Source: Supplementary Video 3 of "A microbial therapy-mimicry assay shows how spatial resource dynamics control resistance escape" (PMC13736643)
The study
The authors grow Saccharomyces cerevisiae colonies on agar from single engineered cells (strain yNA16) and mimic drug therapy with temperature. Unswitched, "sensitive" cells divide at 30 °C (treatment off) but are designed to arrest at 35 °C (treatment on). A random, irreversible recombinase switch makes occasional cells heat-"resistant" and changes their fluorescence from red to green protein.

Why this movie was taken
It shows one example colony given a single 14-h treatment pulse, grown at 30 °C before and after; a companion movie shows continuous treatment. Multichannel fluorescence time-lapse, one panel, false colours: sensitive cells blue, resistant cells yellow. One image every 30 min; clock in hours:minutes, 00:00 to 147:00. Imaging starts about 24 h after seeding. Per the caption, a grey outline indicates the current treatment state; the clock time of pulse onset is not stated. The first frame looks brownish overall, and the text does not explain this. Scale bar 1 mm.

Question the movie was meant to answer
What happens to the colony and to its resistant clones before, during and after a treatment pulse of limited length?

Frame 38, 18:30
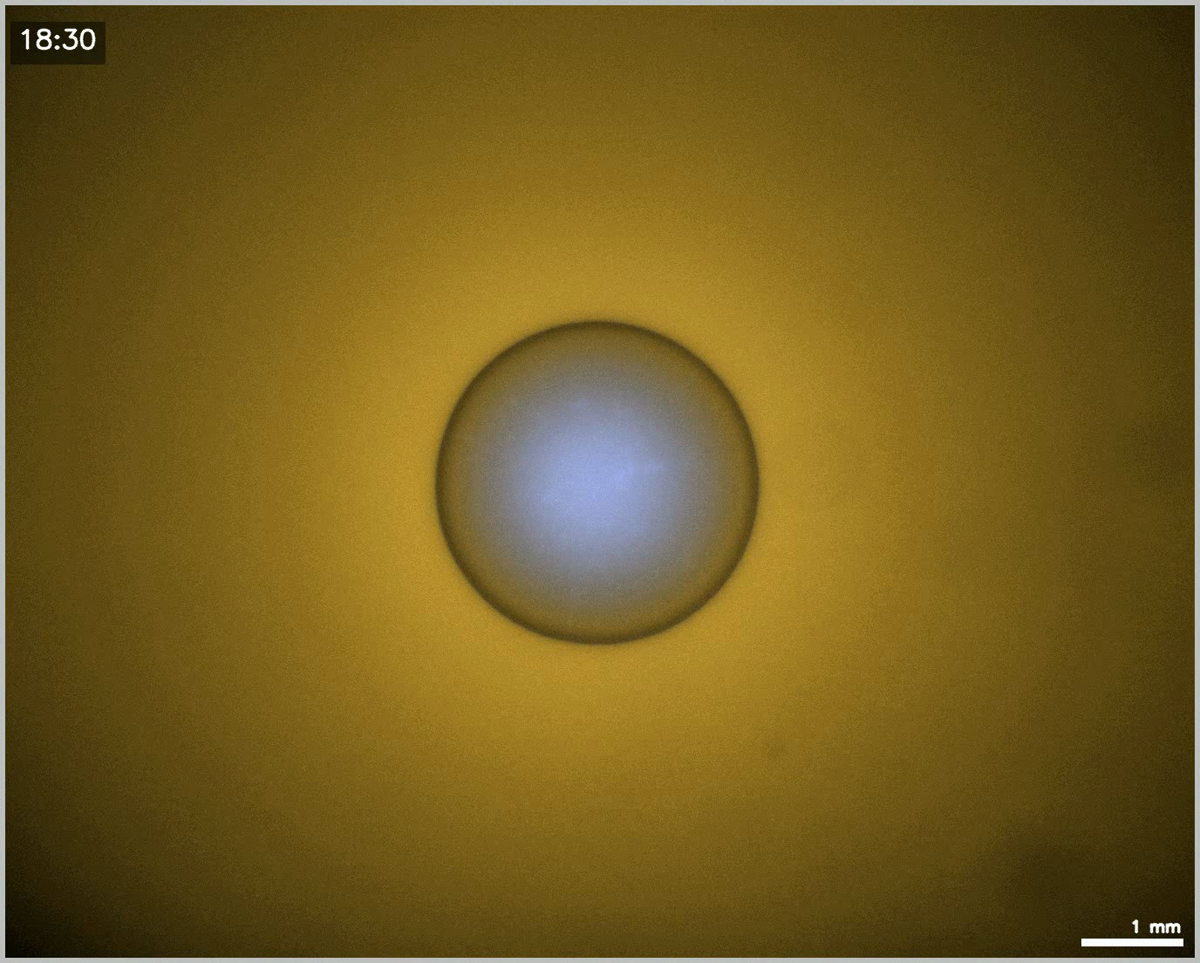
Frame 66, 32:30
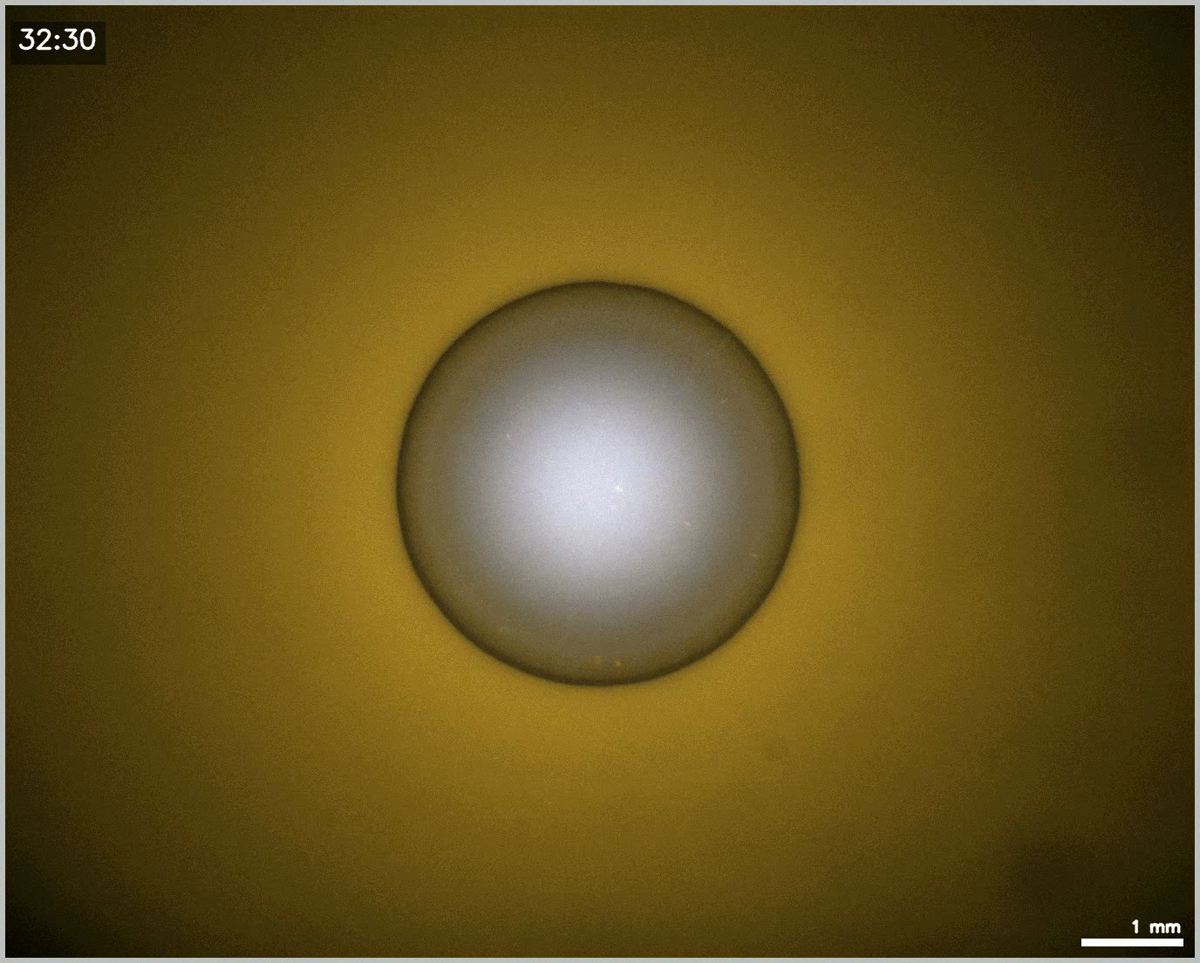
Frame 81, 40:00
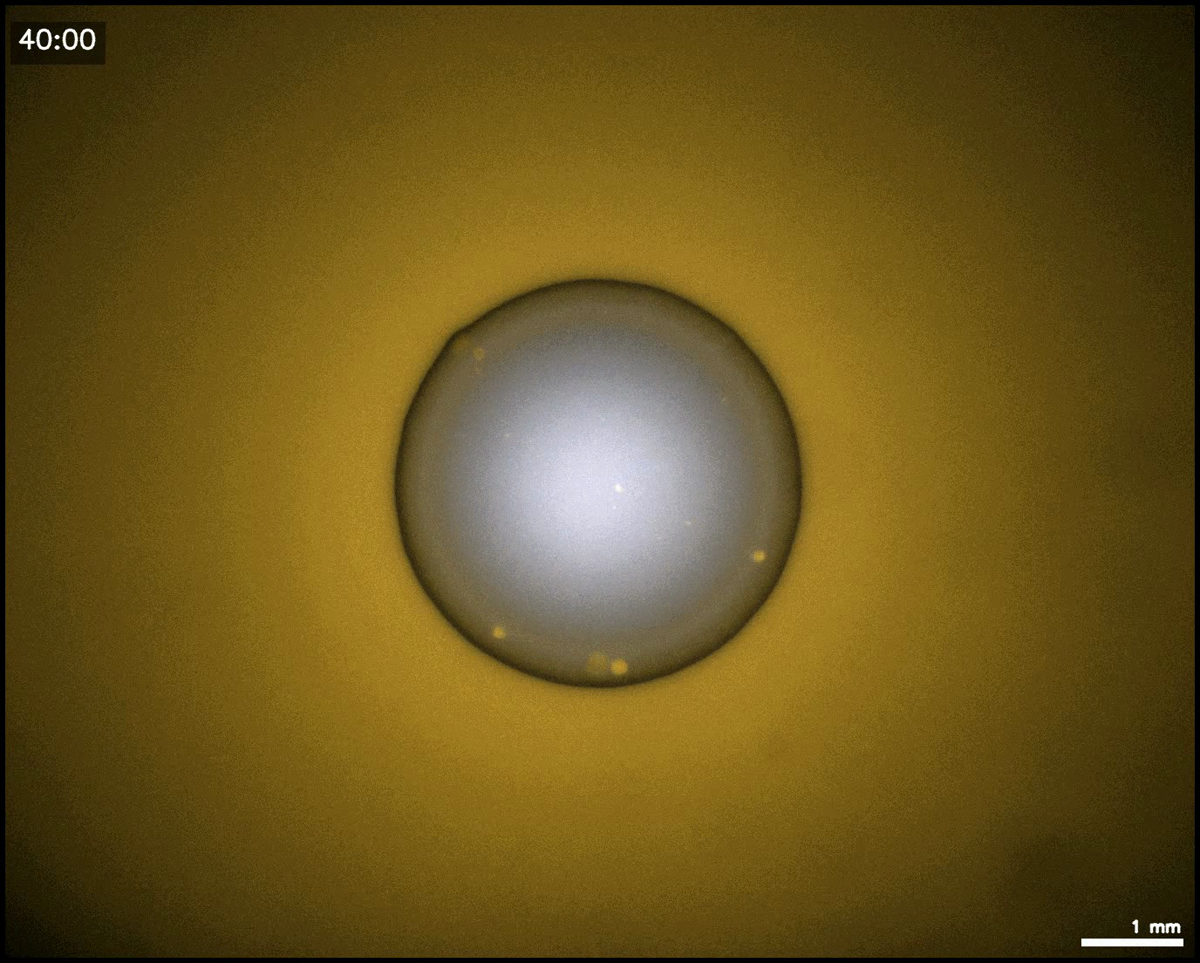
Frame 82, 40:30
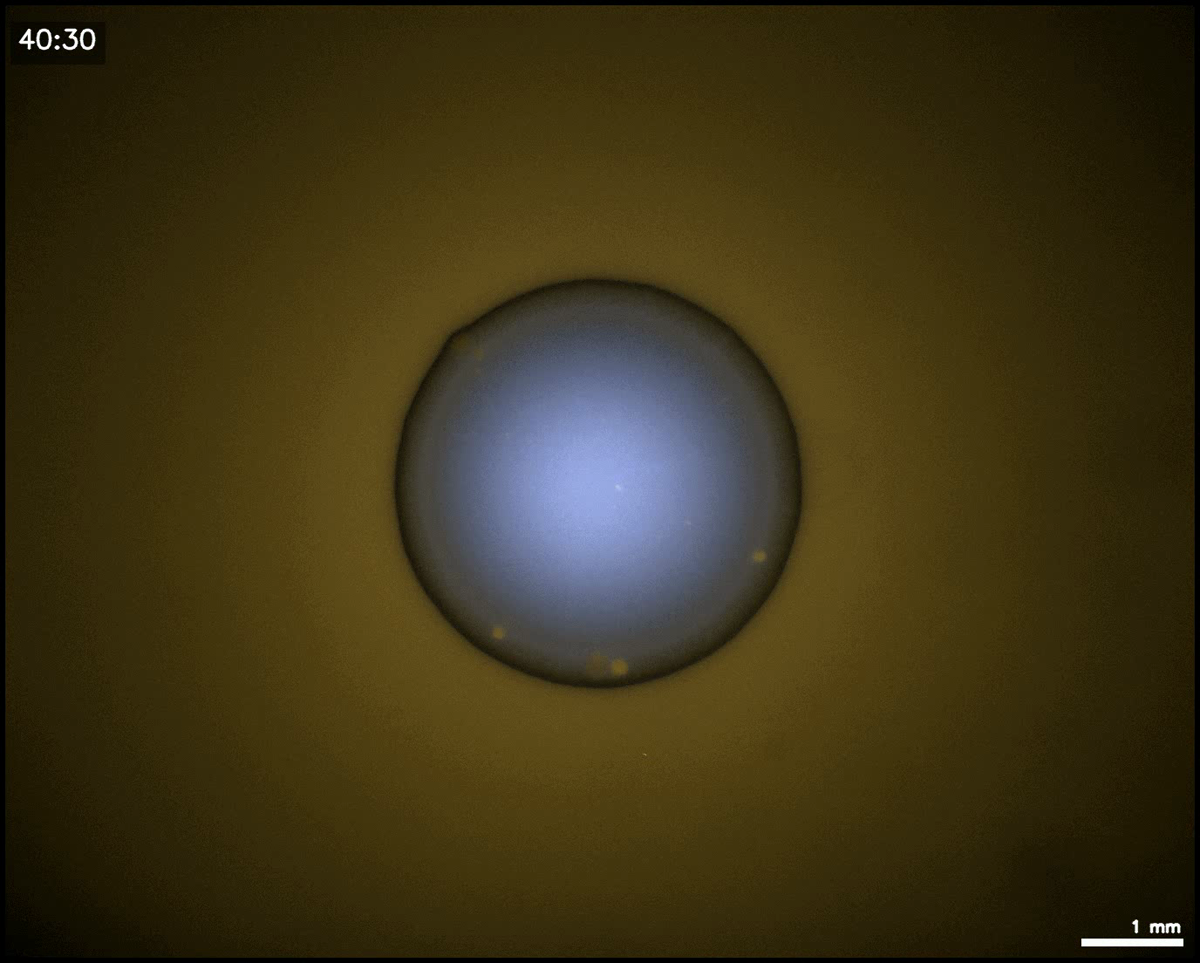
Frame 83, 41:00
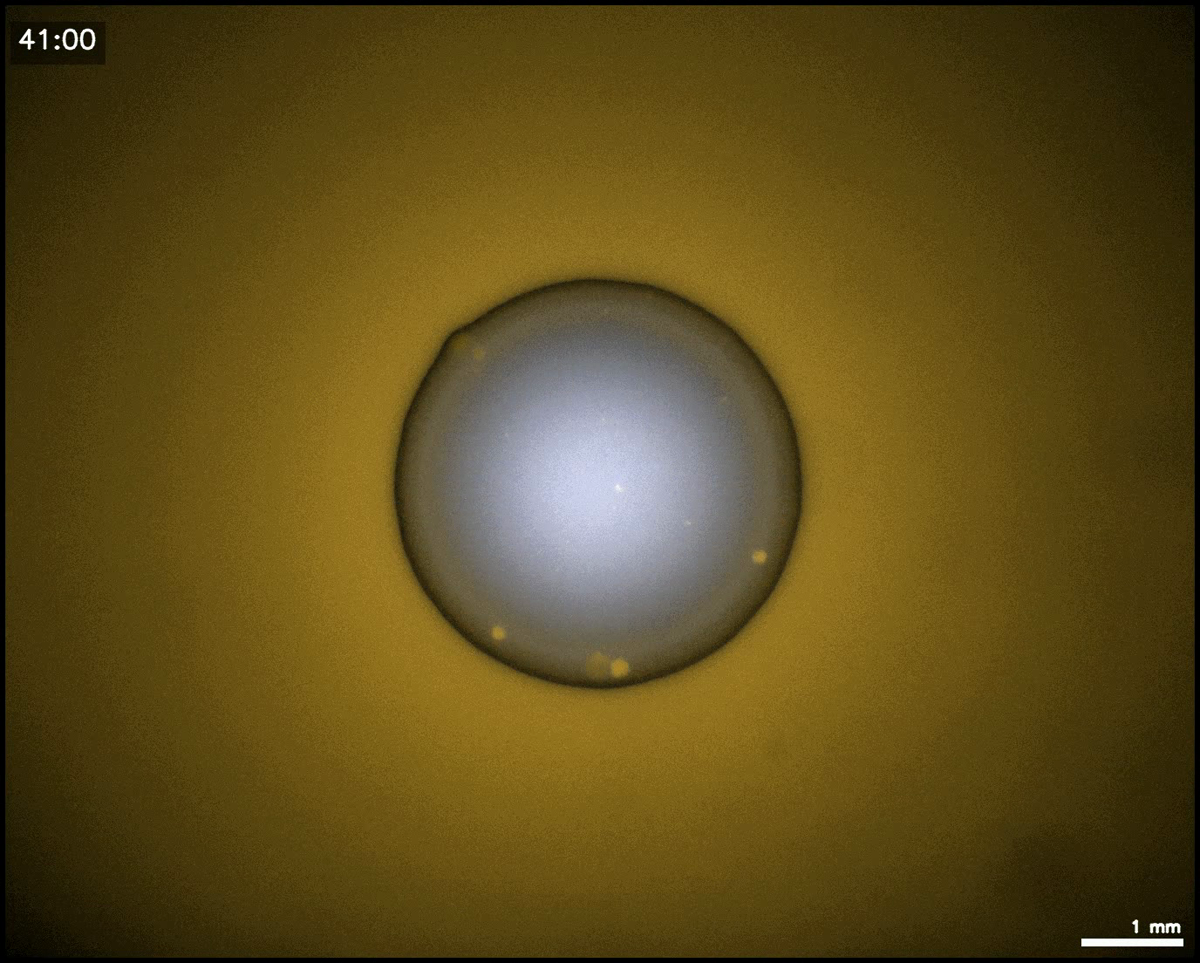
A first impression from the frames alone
Resistant clones break out almost entirely after treatment, so the recovery lag rather than the pulse supplies most of their gain. Seen: at 32:30, near the end of the pulse, foci are tiny and the edge is still circular. The first bulge appears around 39:00-40:00, and the lobe and pair do most of their escape between 41:00 and 60:30 at 30 °C. Inference: during the pulse clones were still too small or too far behind the edge to use their advantage; the competitive window was effectively the pulse plus its long after-effect. This resembles a post-antibiotic effect that extends selection beyond the dose.

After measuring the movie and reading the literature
Resistant clones break out after the heat stops
In three yeast colonies, all five heat-resistant clones that broke through the edge after a first heat period did so only after the heat had ended, while their arrested neighbours were still slow to restart; the paper already says and plots this.

The untested part comes first: no movie shows a pulse without a slow restart, so how much the lag causes cannot be separated from the pulse here. The best control available, one continuous-heat colony, speaks against treating them as alternatives.

The reader saw correctly. The border marks heat at 18:00-32:30. At its end the colony was round and neither the lobe nor the pair led the clone-free edge (0 and -2 um). By 60:30 they led by 645 and 468 um, with 83% and 80% of their 72-h lead won between 41:00 and 60:30. The clone-free edge stayed almost still until about 48:30, sixteen hours after cooling. Clone-free sectors scattered by only 0-5 um while the lobe rose to 132 um.

It repeats in a small sample. In three colonies with a long first heat period, 5 of 5 breakout lobes were within clone-free scatter when heat ended. One 4/18 colony made no clone bulge in its first pause. These are example movies chosen by the authors.

The explanation is partly right. Clones gain while neighbours are arrested, and the arrest outlasts the heat. But in continuous heat nothing had broken out by 32:30 either; the first bulge rose near 49 h, in heat, and then moved at up to 68 um/h, faster than the pulse lobe's 40-45. One clone there grew in heat about as fast (0.23 per h in log area) as three clones at 30 C (0.20-0.23). Two of three tracked foci were visible before heat ended. I infer that the pulse opens the window and the lag holds it open, and that late breakout mostly reflects the time a buried focus needs to reach the edge. Nutrient control is the authors' proposal; I did not measure it.

None of this is new. The paper says no mutant had escaped at interruption, that sensitive growth resumed only after a substantial lag, that near-front mutants escaped meanwhile, and that the safe pulse is therefore shorter. Supplementary Fig. 1a shows the same stall and recovery for 12 colonies, and Supplementary Fig. 4 varies the delays in simulation. My split of the lead (48% during restart) is one colony, and the 11.5/21 colony differs. Fig. 2g-h could be read only as text. The post-antibiotic analogy is fair for kinetics (PMC5658699). Verdict: real, already reported, low interest.

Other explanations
1. Cooling itself releases heat-slowed clones: about 5%. For: 5 of 5 lobes follow cooling. Against: 1 of 1 continuous-heat colony breaks out without cooling, and its one tracked clone is not slower.
2. Timing set by clone depth and growth from few cells, with the lag only permissive: likely as a contributor (about 40%), compatible with the best explanation. For: first bulges at about 31-34 h in two colonies, 38-41 h here, 49 h in continuous heat. Against as the whole story: SE and SW clone radius growth fell from 9-10 to 3-4 um/h as neighbours restarted, although crowding within the clone could also slow it.
3. Display, focus or border artefact: under 2%. Leads of hundreds of um exceed the 10-20 um border shift and the clone-free scatter.
4. Weak arrest early in the pulse, so little advantage then: partly true. The sensitive edge still moved over 30 um/h until about 24 h, so the effective arrest is shorter than the heat. This favours a contribution from the after-effect.

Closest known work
Nearest: PMC13736643 (source, opened): same colony, same claim, 12 replicates; lacks only my percentage split.
PMC5658699 (opened, keyword passages): bacterial post-antibiotic effect; growth suppression outlasts the drug. Differs: no space and, in those passages, no sensitive-resistant competition.
PMC9789051 (opened, keyword passages): same synthetic-mutation approach in yeast colonies; resistant clones expand as domes once hygromycin halts sensitive cells. Differs: no pulse end or recovery lag in those passages.
PMC9053239 (abstract opening only): model of spatial competition in adaptive therapy.

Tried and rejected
First trace of the continuous movie used a wrong centre; redone. Its traces after about 80 h, near other clones, were not used. Speed steps at 18 and 32.5 h rejected as border artefacts. Clone growth inside the pulse could not be measured: foci fall below detection before about 31.5 h, so this is no evidence of slow growth. Baseline correction in a check starts at 27.5 h, which is the 9/18 heat end, so that colony's heat-end lead rests on the uncorrected 5 um in a check. Later heat cycles were not analysed. Four literature searches gave no spatial pulse-and-lag case outside the source.

